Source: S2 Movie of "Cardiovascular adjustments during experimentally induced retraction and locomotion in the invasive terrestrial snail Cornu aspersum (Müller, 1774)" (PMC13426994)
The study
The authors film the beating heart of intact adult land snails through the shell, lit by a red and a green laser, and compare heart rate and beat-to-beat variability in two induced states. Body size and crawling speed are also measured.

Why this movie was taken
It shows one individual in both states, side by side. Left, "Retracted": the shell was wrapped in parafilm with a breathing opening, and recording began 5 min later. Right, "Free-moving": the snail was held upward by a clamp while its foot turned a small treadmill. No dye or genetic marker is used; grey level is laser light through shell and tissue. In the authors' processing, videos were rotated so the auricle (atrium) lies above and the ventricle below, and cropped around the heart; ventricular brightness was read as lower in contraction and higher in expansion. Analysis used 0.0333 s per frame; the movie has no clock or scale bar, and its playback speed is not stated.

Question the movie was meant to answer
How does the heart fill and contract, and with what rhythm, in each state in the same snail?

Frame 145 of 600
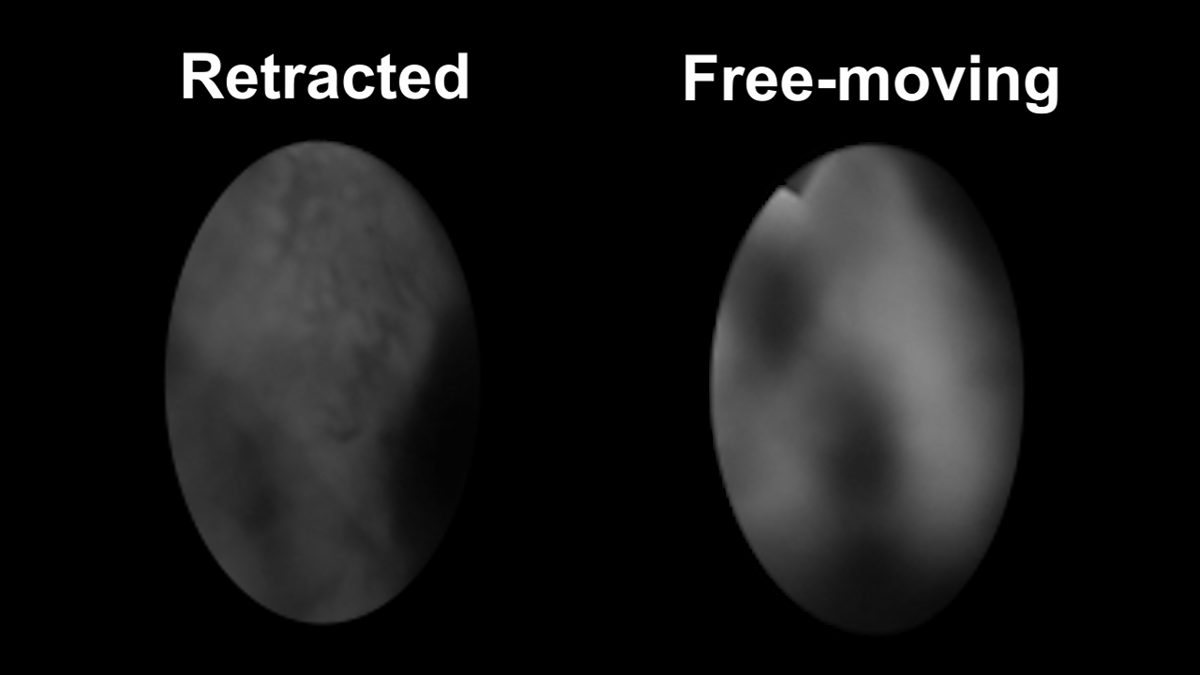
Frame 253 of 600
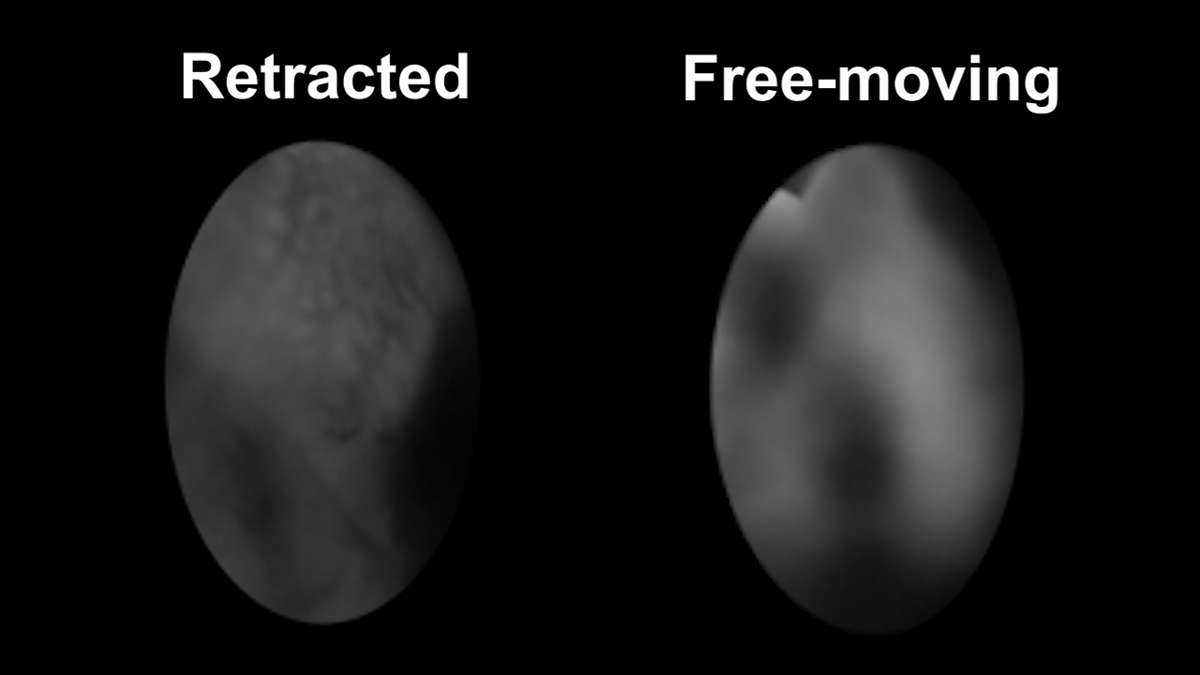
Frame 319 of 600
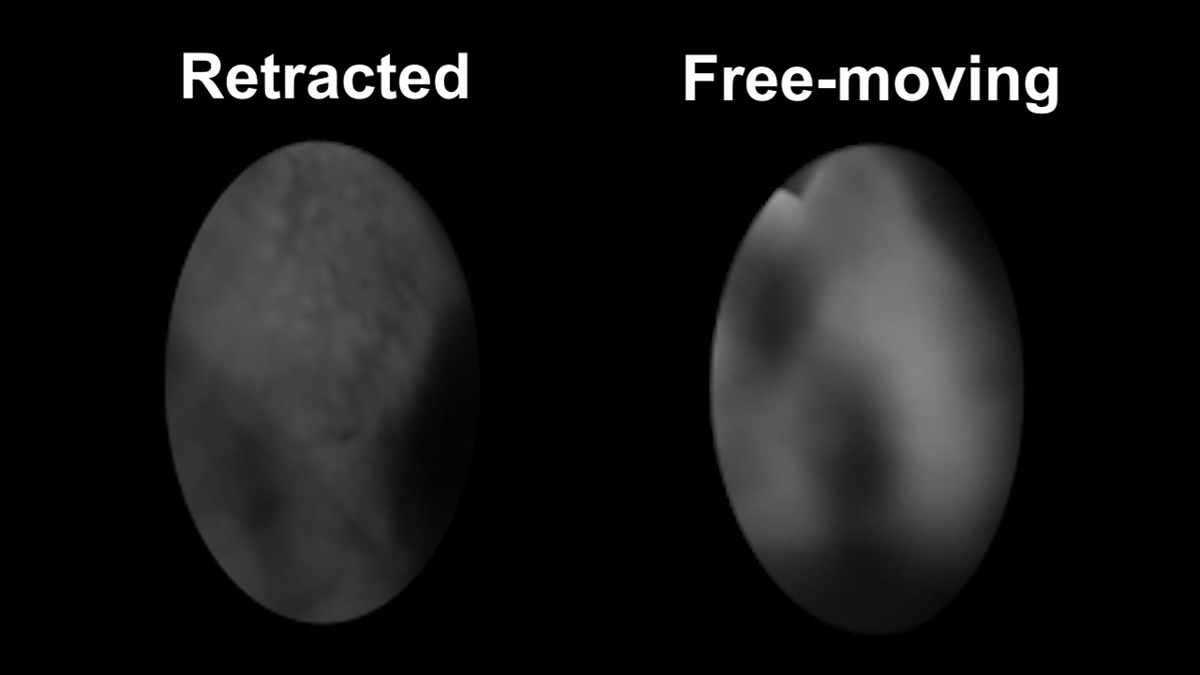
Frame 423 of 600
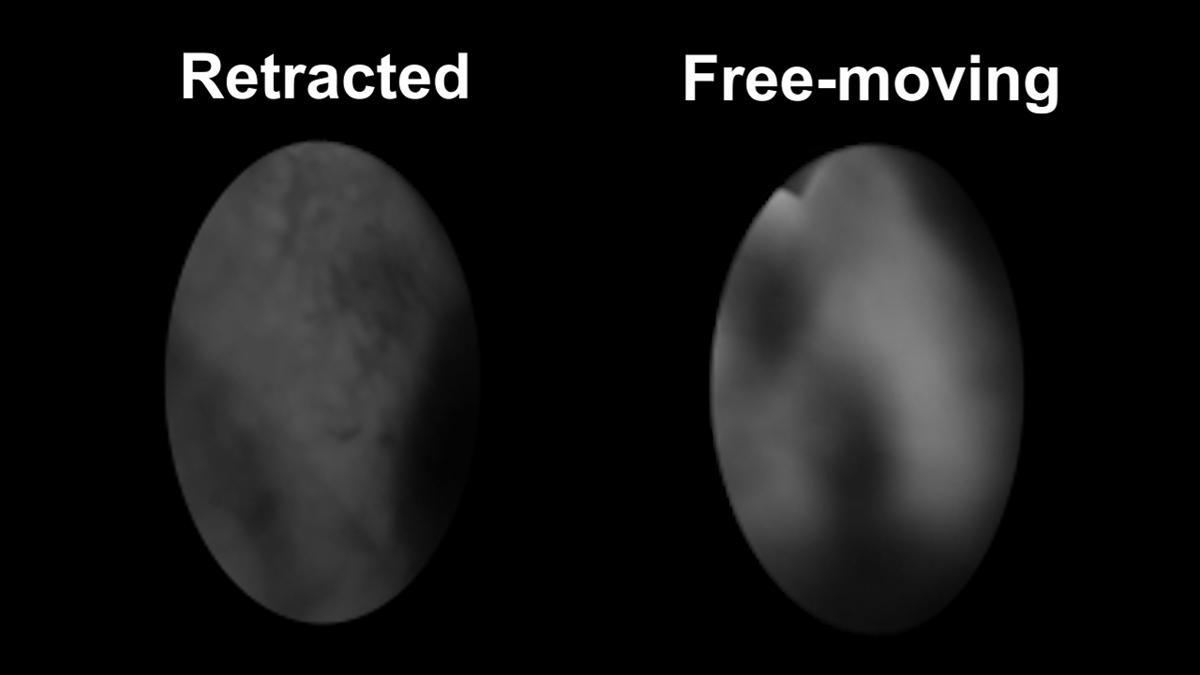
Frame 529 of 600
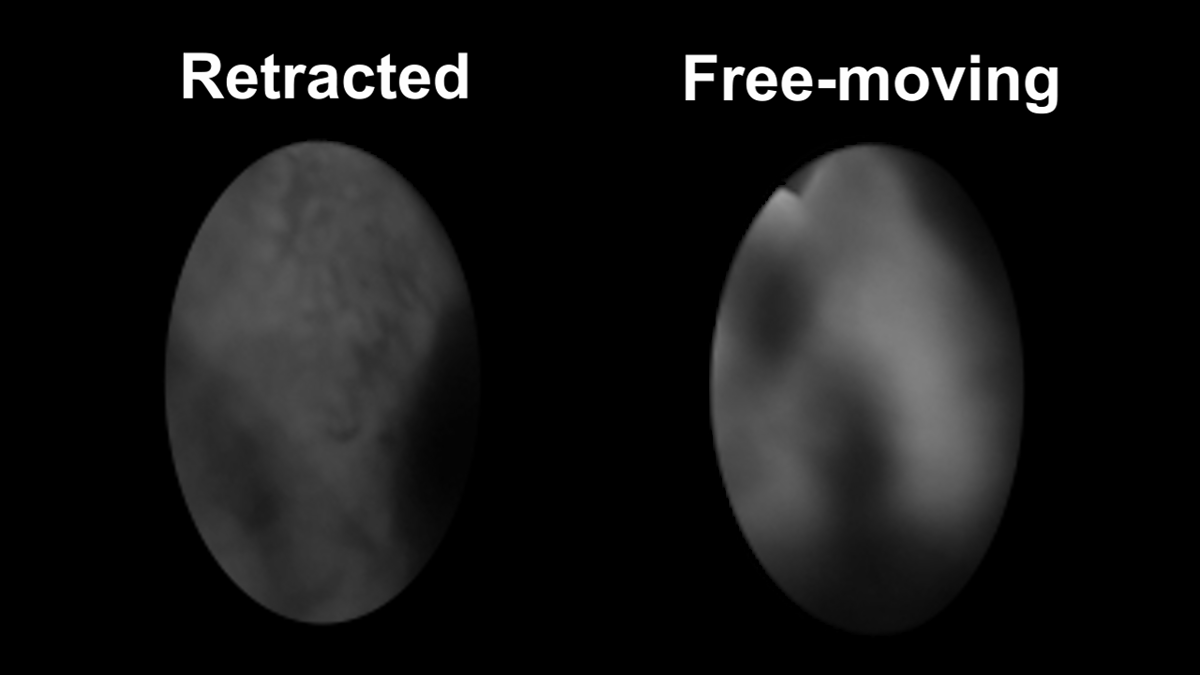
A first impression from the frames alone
The retracted ventricle shortens a second, weaker time before each auricular discharge. The ventricular region dims weakly from about frames 63, 225, 377 and 539 while the auricular flank stays pale and its lower margin sharpens (frames 240-257 and 564). The auricle discharges only afterwards, from about 101, 260, 411 and 578, and a larger ventricular dimming follows. A normal gastropod beat runs from auricle to ventricle, so a ventricular shortening with no visible discharge before it is unexpected. It could be a ventricular escape beat that triggers the auricle retrogradely, a paired beat on a partly filled ventricle, or passive displacement of the junction by a swelling auricle. All four discharges seen have it, and the crawling heart shows no equivalent. The cause is inference.

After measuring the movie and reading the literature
Retracted snail's ventricle beats twice per auricle discharge
In the one retracted snail shown, the ventricle appears to contract twice for each emptying of the auricle, and the extra contraction starts about 1.2 seconds before the auricle empties (4 of 4 times), an order the paper's ventricle-only trace does not show.

No electrical or pressure record exists, so what starts the extra beat, and whether it triggers the auricle, cannot be tested here. All doublets come from one snail.

What is seen is solid. In the retracted heart the ventricle dims before 4 of 4 auricular discharges, about 36 frames ahead. The change starts at or near the auricle-ventricle junction and spreads into the ventricle; 5-7 frames later the auricular flank brightens. Control regions barely change or go the other way, so drift is not the cause.

The first reader's 'auricle stays pale' needs narrowing. A small auricular dip, 7-14% of a discharge, accompanies the onset in 4 of 4. It does not lead the junction, and the auricle top is quiet in 3 of 4. It could be a bulging junction or a weak local auricular contraction. So there is no discharge first, but auricular activity is not excluded.

'Weaker' is true only of amplitude. The ventricle starts partly refilled, the peak speed equals the main beat's, and the junction ends 3-16 rows lower in 18 of 18 comparisons. Against this, the right edge of the ventricle mostly ends paler.

The cycle thus reads: auricle discharges, ventricle contracts, ventricle refills slowly without a discharge, ventricle contracts again, auricle discharges. The crawling heart shows one beat per discharge over 17 discharges, and the other movie shows no doublet.

One timing is shared. Auricular discharge follows ventricular onset by 37-41 frames here (4 of 4, right ventricle) and 37-43 in the other retracted snail (7 of 7), even after a long pause. That invites a ventricular trigger. But 0 of 3 main beats here are followed at that lag, so a threshold or refractory period must be assumed.

The strongest rival is that the main fall is passive return and the extra beat is the only systole; a mussel study shows two optical peaks from one systole. The main fall has the delay and relative speed of ordinary systoles in the other snail, and the junction overshoots and rebounds, but the rival is not excluded.

The source plots the double waveform in Fig 3C, calls it an incomplete systole, and traces only the ventricle. It does not report the auricle's timing. What is left as new is that timing, in one animal; its published beat count would be about twice this auricle's rate (inference).

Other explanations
1. The main fall (114-150) is passive return of blood, and A is the only systole, after a long delay (0.13). FOR: discharge-to-A delay ~120 frames resembles S1's 117; a slow mussel heart gives two optical peaks per systole (PMC5155536). AGAINST: main falls have the start delay (15-16 frames) and relative speed (-0.04) of S1's regular systoles (14-22 frames; -0.037 to -0.052), and the junction passes its rest row then rebounds (113-115 vs 90-93). Not excluded.
2. A weak auricular contraction near the junction starts A (0.12). FOR: dips of 7-14% of a discharge in 4 of 4, within 0-2 frames of ventricular onset. AGAINST: no ventricular brightening, auricle top quiet in 3 of 4, mid-auricle never first. An upward bulge of the junction would look the same. Only electrodes would settle it.
3. A swelling auricle pushes the junction down (0.05). AGAINST: ventricle dims 5-7 frames before the flank brightens; the auricle first darkens slightly.
4. Light, body movement, splice or duplicated frames (<0.02): opposite signs in adjacent chambers, small or opposite control changes.
5. The authors' 'incomplete systole' fits the main beat ending 3-16 junction rows short, but leaves out the second contraction that completes it.

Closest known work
Nearest: PMC13426994 (source, opened): same recording and same double ventricular waveform; it calls it incomplete systole or diastole. Left as new: two ventricular falls per auricular discharge, start at the junction, ventricle before discharge.
PMC5155536 (opened at passages): mussel infrared traces with two peaks at slow heart rates, resolved by MRI as end of ventricular filling and start of ventricular contraction (or auricular filling). Same: two optical peaks in a slow mollusc heart. Differs: one systole per cycle, bulk signal; here chambers are resolved in space.
PMC11757823 (search snippet only): human sinus bradycardia alternating with junctional escape; related kind, different animal.
PMC11991691 (search snippet only): mussel heart rate in air; no chamber order.
Ten searches gave no chamber-resolved report in a snail; they cannot cover older snail-heart literature outside this archive.

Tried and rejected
Global light drift (strong only in the first ~60 frames); duplicates and splices; passive push by the auricle; calling A feeble (same speed, junction ends lower). Junction tracker on raw gradients locked to static texture, replaced in checks. Two upward jumps of the crawling tracker were tracker errors. My first draft said the auricular flank does not darken; a check shows a small dip, so that is withdrawn. Doublets looked for in crawling S2 and both S1 states: none.

